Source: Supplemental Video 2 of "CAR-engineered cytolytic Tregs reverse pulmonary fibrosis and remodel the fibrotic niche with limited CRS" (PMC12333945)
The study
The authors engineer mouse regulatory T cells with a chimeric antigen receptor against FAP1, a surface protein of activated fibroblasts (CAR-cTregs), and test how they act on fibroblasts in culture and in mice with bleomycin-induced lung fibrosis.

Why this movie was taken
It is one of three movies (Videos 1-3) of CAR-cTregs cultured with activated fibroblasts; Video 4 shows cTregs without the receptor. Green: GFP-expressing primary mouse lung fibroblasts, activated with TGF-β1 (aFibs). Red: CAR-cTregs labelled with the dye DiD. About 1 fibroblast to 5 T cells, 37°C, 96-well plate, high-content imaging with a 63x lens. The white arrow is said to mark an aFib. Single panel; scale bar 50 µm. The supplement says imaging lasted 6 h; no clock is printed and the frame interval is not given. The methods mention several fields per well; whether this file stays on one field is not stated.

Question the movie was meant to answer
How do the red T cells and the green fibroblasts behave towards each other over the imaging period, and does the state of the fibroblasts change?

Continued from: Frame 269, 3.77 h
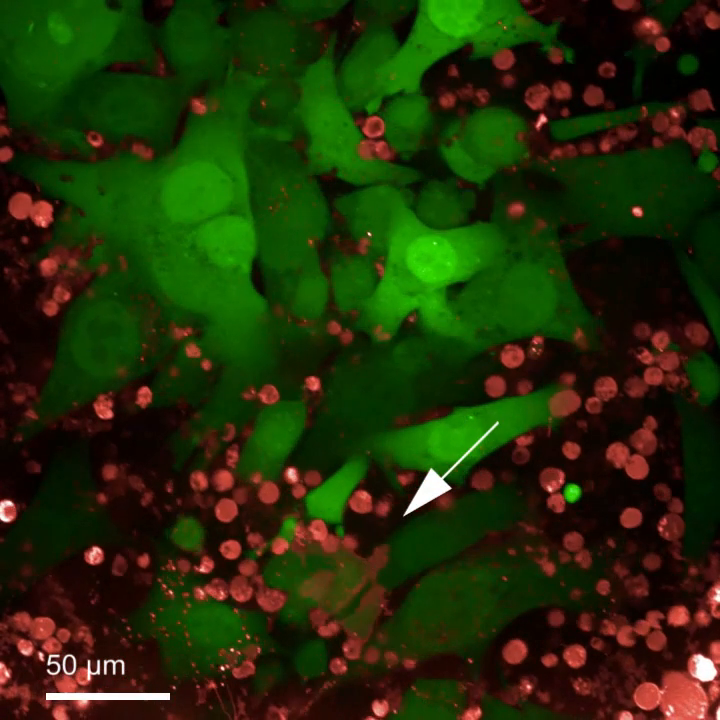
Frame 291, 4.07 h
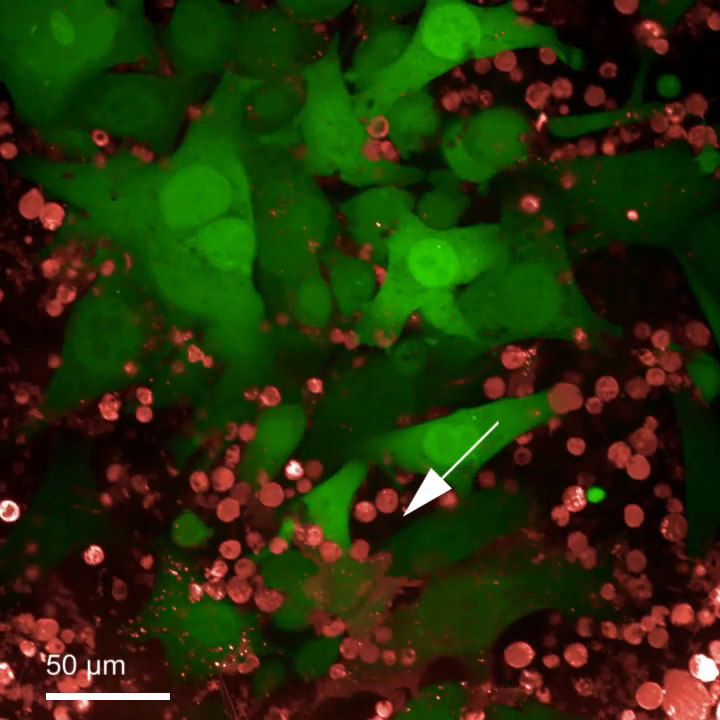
The fibroblasts keep extending among the Tregs while T-cell dye spreads further, still without visible lysis. The pointed bright fibroblast lengthens its lower process, already longer at 3.82 h, into a broad foot that meets several Tregs lining the DiD-positive sheet. Those Tregs were already there, so protrusion explains this contact better than recruitment.

The sheet changes from smooth-edged to ragged and finger-like by 3.98 h, with DiD-positive specks over its surface. The strip of the arrowed cell's tail that had parted the sheet is gone: the tail was either drawn in or covered, and the cell's rear now ends at the sheet while its GFP-filled front stays spread. A faint DiD haze and rim also appear across the neighbouring dim fibroblast, which keeps its GFP, and a second DiD-positive film comes up between fibroblasts further below. This favours labelled membrane or dye on flattened cells over stacked Tregs, although a lower focal plane could also expose it.

The fibroblast beside the arrow's shaft still abuts its large DiD-positive partner, supporting durable contact but not CAR signalling. A second Treg appears near the arrowhead by 3.98 h, too little for general recruitment, and most Tregs remain round.

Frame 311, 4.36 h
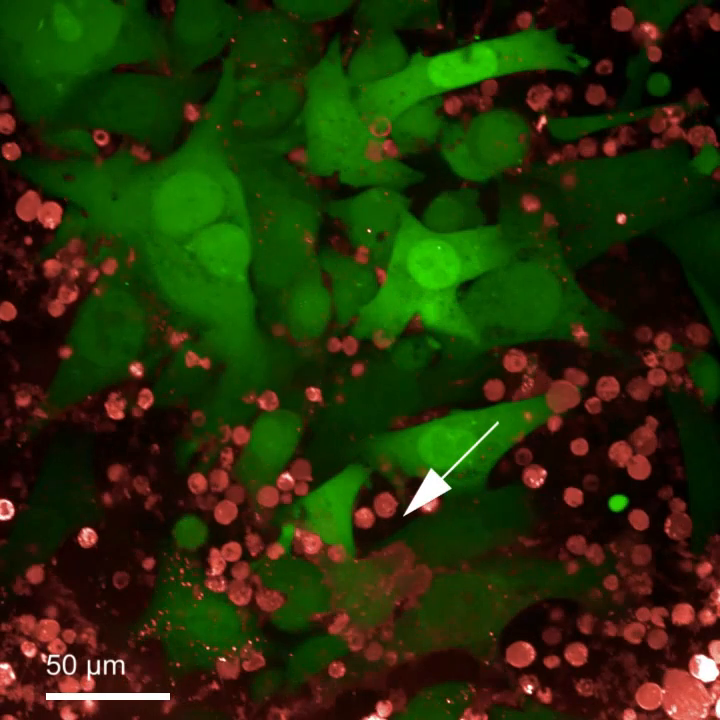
The DiD-positive sheet below the pointed bright fibroblast behaves like the edge of a living, motile cell. Its ragged fingers give way to a broad, lobed apron by 4.22 h, then to a smoother, rounded lobe pushed several micrometres farther along the neighbouring dim fibroblast. Such protrusion and ruffling probably need actin, so a dye-carrying fibroblast or another flattened cell fits better than stacked Tregs or inert debris. GFP persists beneath it, again without visible lysis.

In the upper cluster, one fibroblast straightens into a broad band with a serrated tip, and its nucleus goes from round to elongated by 4.36 h, consistent with tension along its axis, although focus could contribute. The small ragged cell rounds smoothly again.

A granular Treg probably moves about 15 µm toward the fibroblast beside the arrow's shaft, while a loose GFP-positive body drifts the opposite way, favouring motility over stage drift. That fibroblast keeps its large DiD-positive partner; most Tregs stay put.

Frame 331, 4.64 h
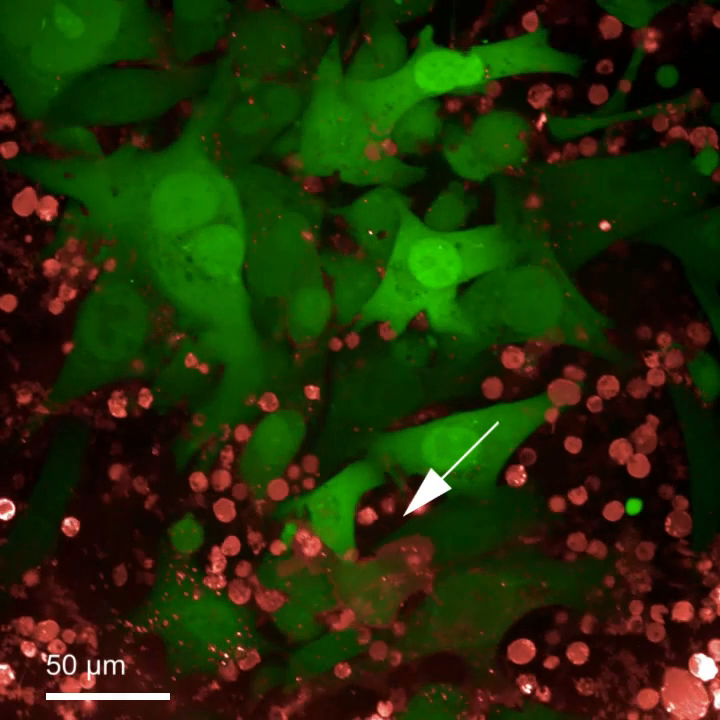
The DiD-positive sheet keeps behaving as a live, ruffling edge: its lobe breaks into a ragged, speckled margin by 4.54 h, then reforms by 4.64 h as a rounded lobe toward the arrowhead, with short fingers left on its far side. This probably reflects alternating protrusion and retraction by a dye-carrying, flattened cell. GFP remains visible beneath it, so lysis is still not evident.

The granular Treg moves another 7 µm or so toward the fibroblast beside the arrow's shaft, then stalls close to its lower flank. The loose GFP-positive body again drifts away, so stage drift cannot explain both. Two steps support approach by this Treg, but not CAR guidance. The large DiD-positive partner stays at the fibroblast's tip.

In the upper cluster, the band-like fibroblast narrows, sends out a spike beside its nucleus and shifts the nucleus back about 6 µm, so its straight form was temporary. The small rounded cell turns ragged again; most Tregs stay put.

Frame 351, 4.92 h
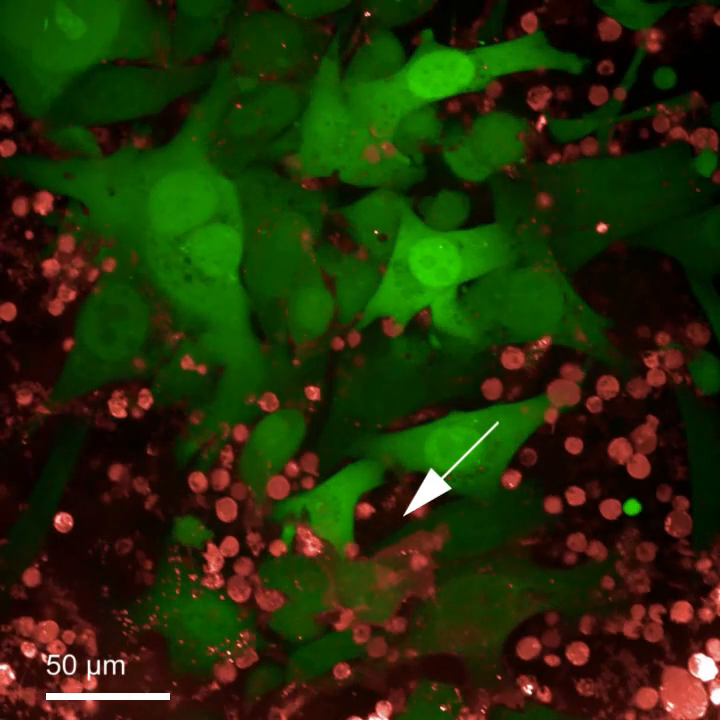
The DiD-positive flattened cell is still cycling its edge, with no sustained advance. By 4.78 h its rounded lobe near the arrowhead breaks into a ragged, finger-like margin, with one narrow extension a few micrometres farther along the neighbouring dim fibroblast. Repeated switching between lobe and fingers fits actin-driven ruffling and retraction better than passive membrane debris. GFP remains beneath it, so lysis is still not evident.

The fibroblast beside the arrow's shaft keeps its large DiD-positive partner, and the small Treg wedged under that partner, present since about 4.2 h, stays in place, so both contacts last. At the lower flank, a smaller, smoother Treg and a dim disc replace the granular Treg, so its identity is uncertain and the approach inferred at 4.64 h is weaker.

In the upper cluster, the fibroblasts have spread across three Tregs held between them: the ring-shaped one is nearly gone and the other two show only dimly within the GFP sheet. The band-like fibroblast's nucleus becomes a smooth oval, probably from changing tension or focus. The small ragged cell becomes flatter and more irregular, consistent with blebbing or partial respreading. Most Tregs elsewhere stay round and in place.

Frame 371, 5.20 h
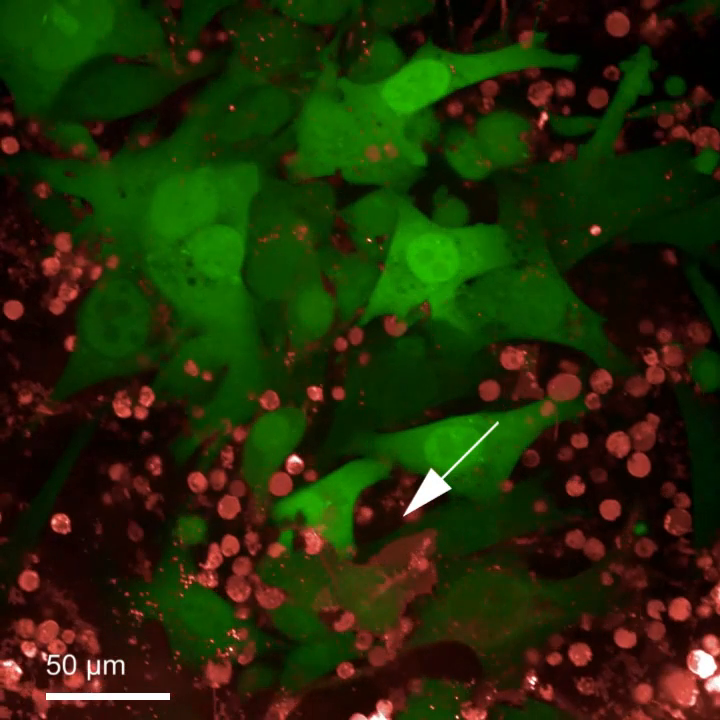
The fibroblasts are still reshaping and extending among Tregs, again without visible lysis. The fibroblast beside the arrow's shaft now pushes a tapered GFP-filled tip about 10 µm past its large DiD-positive partner, first as a short point at 4.96 h. The large cell stays put, so contact neither blocks protrusion nor triggers retraction. Its lower-flank Treg fades, giving no support for recruitment there.

The DiD-positive flattened cell switches back from ragged to a smoother, angular sheet, with small fingers left on its far margin, so it keeps ruffling without net advance. A smaller triangular DiD-positive sheet appears among Tregs near the large partner, probably a flattened T cell or transferred membrane.

In the upper cluster, the band-like fibroblast's nucleus moves about 10 µm rearward while its forward arm narrows, consistent with cytoskeletal forces repositioning it; nearby nuclei barely shift. Another process farther along thickens and ends in a knobbly tip. The loose GFP-positive body largely vanishes, probably by drifting out of focus. Most Tregs stay round and in place.

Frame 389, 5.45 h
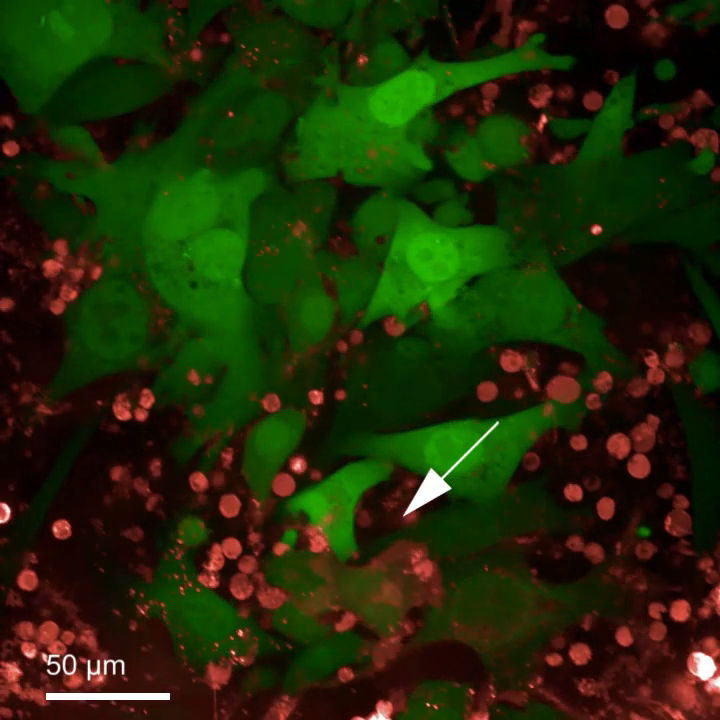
The fibroblasts are still repositioning their contents and edges, with no visible lysis. In the upper cluster, the band-like cell's nucleus moves roughly another 7 µm rearward while its forward arm stays extended, now with a forked tip. Neighbouring nuclei move much less, so cytoskeletal forces within this cell are the likely cause. The last two Tregs that these fibroblasts had spread across fade almost completely, while Tregs in the next gap stay sharp, so a global focal shift cannot explain it; covering, displacement or uptake by the fibroblasts all fit. The knobbly process farther along pulls back about 10 µm into a pointed, broad-based wedge, consistent with contraction of an intact protrusion.

The DiD-positive flattened cell loses its angular corner near the arrowhead and forms a rounded, speckled margin, another turn of its ruffling cycle without net advance. The pointed bright fibroblast draws in its side edge by about 5 µm but keeps its GFP-filled body and lower foot. The fibroblast beside the arrow's shaft still abuts its large DiD-positive partner, and its GFP-filled end beneath and beyond it is dimmer but broader than at 5.20 h, so that protrusion is holding. The nearby triangular DiD-positive sheet shrinks to a streak. Most Tregs stay round and in place, without general recruitment.

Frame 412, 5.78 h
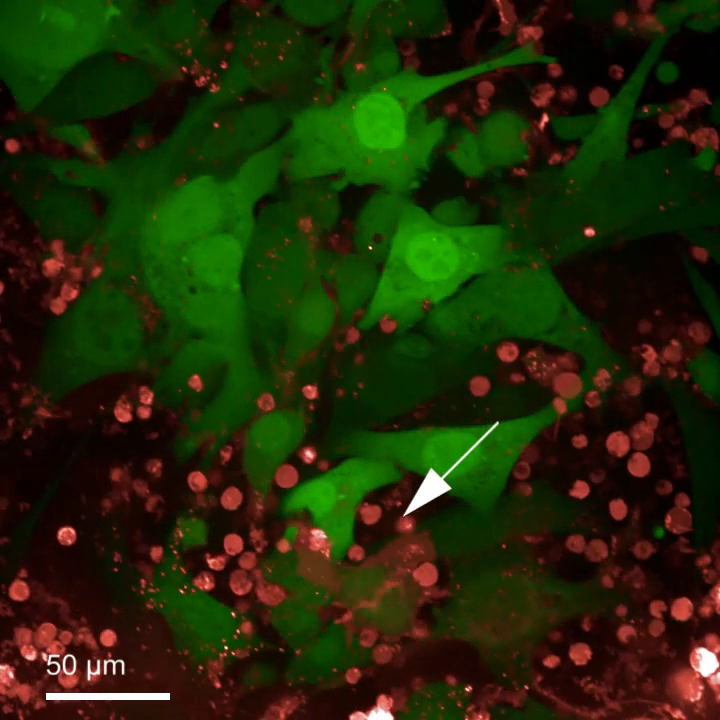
The fibroblasts keep pulling and extending while T cells sit against them, again without visible lysis. In the upper cluster, the band-like cell's nucleus moves another 13 µm or so rearward and becomes rounder as its forward arm thins to a taper. This fits redistribution of cytoskeletal tension; the body stays GFP-filled and its rear edge becomes ragged. The nearby wedge sends a narrow process about 15–20 µm outward, mostly by 5.51 h, so its earlier retraction was reversible.

Beneath the pointed bright fibroblast, the DiD-positive flattened cell draws in its outer margin by 5.78 h, exposing more GFP beside it and leaving a lobed edge, while on its other side a smooth DiD-positive patch now covers part of the small fibroblast where the overlap began. A round Treg becomes distinct on its outer side by 5.51 h, and others appear in the gap near the arrowhead. They may have settled or come into focus, so recruitment is unproven. The fibroblast beside the arrow's shaft still reaches past its large DiD-positive partner. The triangular DiD-positive sheet beside that partner reappears, then becomes a speckled patch, so its apparent loss at 5.45 h was temporary. Most Tregs remain round and scattered.

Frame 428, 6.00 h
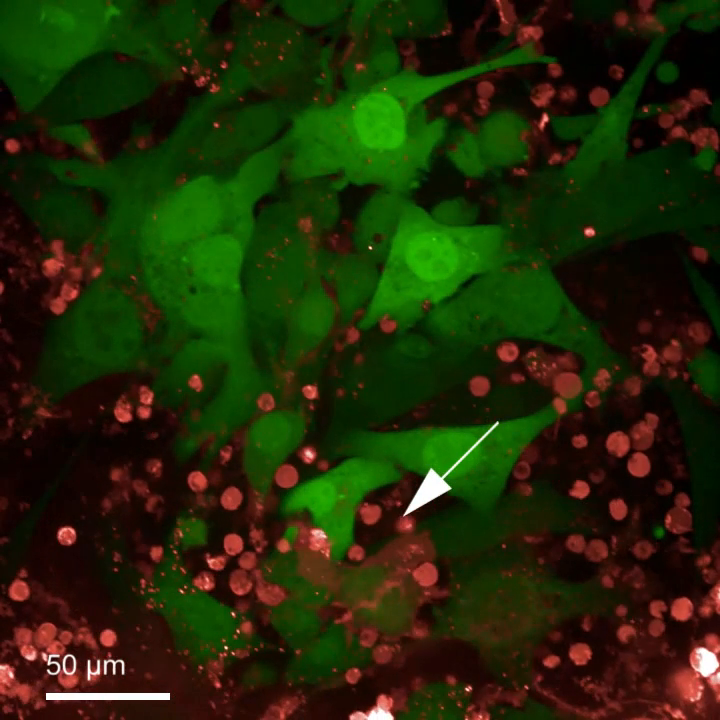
The culture shows no visible change here: even the ruffling DiD-positive edge, the band-like cell's nucleus and the loose Tregs hold exactly the same form and place. Living cells that had been moving until 5.78 h would not all stop at once, so the last image is probably just held, and this interval says nothing about the cells settling down.

The last state is therefore that of 5.78 h. Most fibroblasts are still attached, spread and filled with soluble GFP, including those touching Tregs or carrying DiD-positive material, so widespread lysis did not occur in this field. A few contacts lasted, notably the large DiD-positive cell at one fibroblast's tip, but most Tregs stayed round and scattered. The fibroblasts kept reshaping, yet GFP does not report α-smooth muscle actin or collagen production, so whether they became less activated remains open, as does any role of the CAR without the receptor-free control.

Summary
TGF-β1-activated lung fibroblasts normally pull on and reshape their surroundings through actomyosin and adhesions. CAR-cTregs are designed to recognise FAP1 on their surface. At 0.00 h several fibroblasts were compact and very bright, and Tregs lay scattered both on and between them. The brightest fibroblasts dimmed by about 0.4–0.8 h without emptying or detaching. The area filled by GFP then rose from about 29% of the field to 43% by 2.8 h, and eased to 37% by 5.8 h as signal also faded. The cell with its process at the arrow had changed from a concave, anchored shape to a long, slanted one by 1.83 h. A lower focal plane may exaggerate this spreading.

From about 2.9 h, DiD-positive material overlapped a small fibroblast. By 3.5 h it flanked the arrowed cell's trailing tail, which was withdrawn or covered by 4 h, and it became a flattened sheet of about 1,000 µm² that ruffled over neighbouring cells. One fibroblast reached a large DiD-positive cell by 3.09 h, stayed against it and grew past it after 4.9 h. In the upper cluster, spreading fibroblasts overran three Tregs, which faded by 5.4 h. The final image, first shown at 5.78 h, is held to the end. Most fibroblasts ended spread and GFP-filled, with no clear wave of lysis.

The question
The movie answers this partly. Some Tregs stay close to fibroblasts, most clearly the large DiD-positive cell (3.34, 4.64 and 6.00 h), but most remain round, and general recruitment is not evident. Several contacts formed when fibroblasts extended into T cells already there. The fibroblasts change shape and collectively look more spread (0.00 versus 1.83 and 6.00 h), while retaining GFP beneath DiD-positive material. Video 4, with cTregs lacking the receptor, also shows early dimming, spreading and mostly round Tregs, so these do not need the CAR.

The authors' supplement states that CAR-cTregs induced fibroblast apoptosis by contact, with the arrow marking the target; elsewhere, FAP-targeted CAR-T cells are reported to induce apoptosis in mouse cardiac myofibroblasts (PMC12450108). In Videos 1 and 3 the arrow ends beside a DiD-coated, GFP-containing cell that later contracts with a ragged edge. The DiD-coated cell near the arrow may therefore be the intended target here too. It does not shrink clearly or lose GFP by 5.78 h, and no death marker is present, so its apoptosis is not shown. The movie argues against widespread killing in this field, but not against isolated or later deaths. Whether activation falls cannot be read from GFP or shape.

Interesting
1. A DiD-positive sheet ruffles over fibroblasts from about 4 h. Each of the three CAR movies contains a broad DiD- and GFP-positive patch of roughly 600 µm² or more near its arrow, whereas patches in Video 4 stay at about 200 µm² or less in the images measured. A CAR-dependent membrane transfer is therefore an attractive guess; breast cancer cells can take membrane protein from T cells (PMC11967428). Uptake of debris, dye leakage or a flattened T cell remain possible, and one field per movie is little evidence. Small DiD specks rise late in Video 4 too, so they need not reflect the CAR. A genetically encoded Treg reporter, z-stacks, a caspase reporter and a culture given only medium from dyed cells would separate these.

2. Tregs in the focal plane fall by about 44% (roughly 190 to 110), and they become sparse over the central fibroblasts but persist in gaps. In the receptor-free culture they fall by about 35%, so most of this loss is probably not CAR-specific. The upper-cluster Tregs fade where fibroblasts spread across them while neighbours stay sharp, which favours displacement, covering or engulfment there; Treg death or a focal change may add elsewhere. Z-stacks with a viability dye and T-cell tracking would test it.

3. The upper-cluster fibroblast's nucleus moves about 34 µm rearward between 4.64 and 5.78 h, far more than nearby nuclei, as its forward arm thins. This probably reflects cytoskeletal repolarisation; the movement is fairly certain, a link to Tregs is not. Actin imaging, myosin inhibition and fibroblast-only cultures would test both.

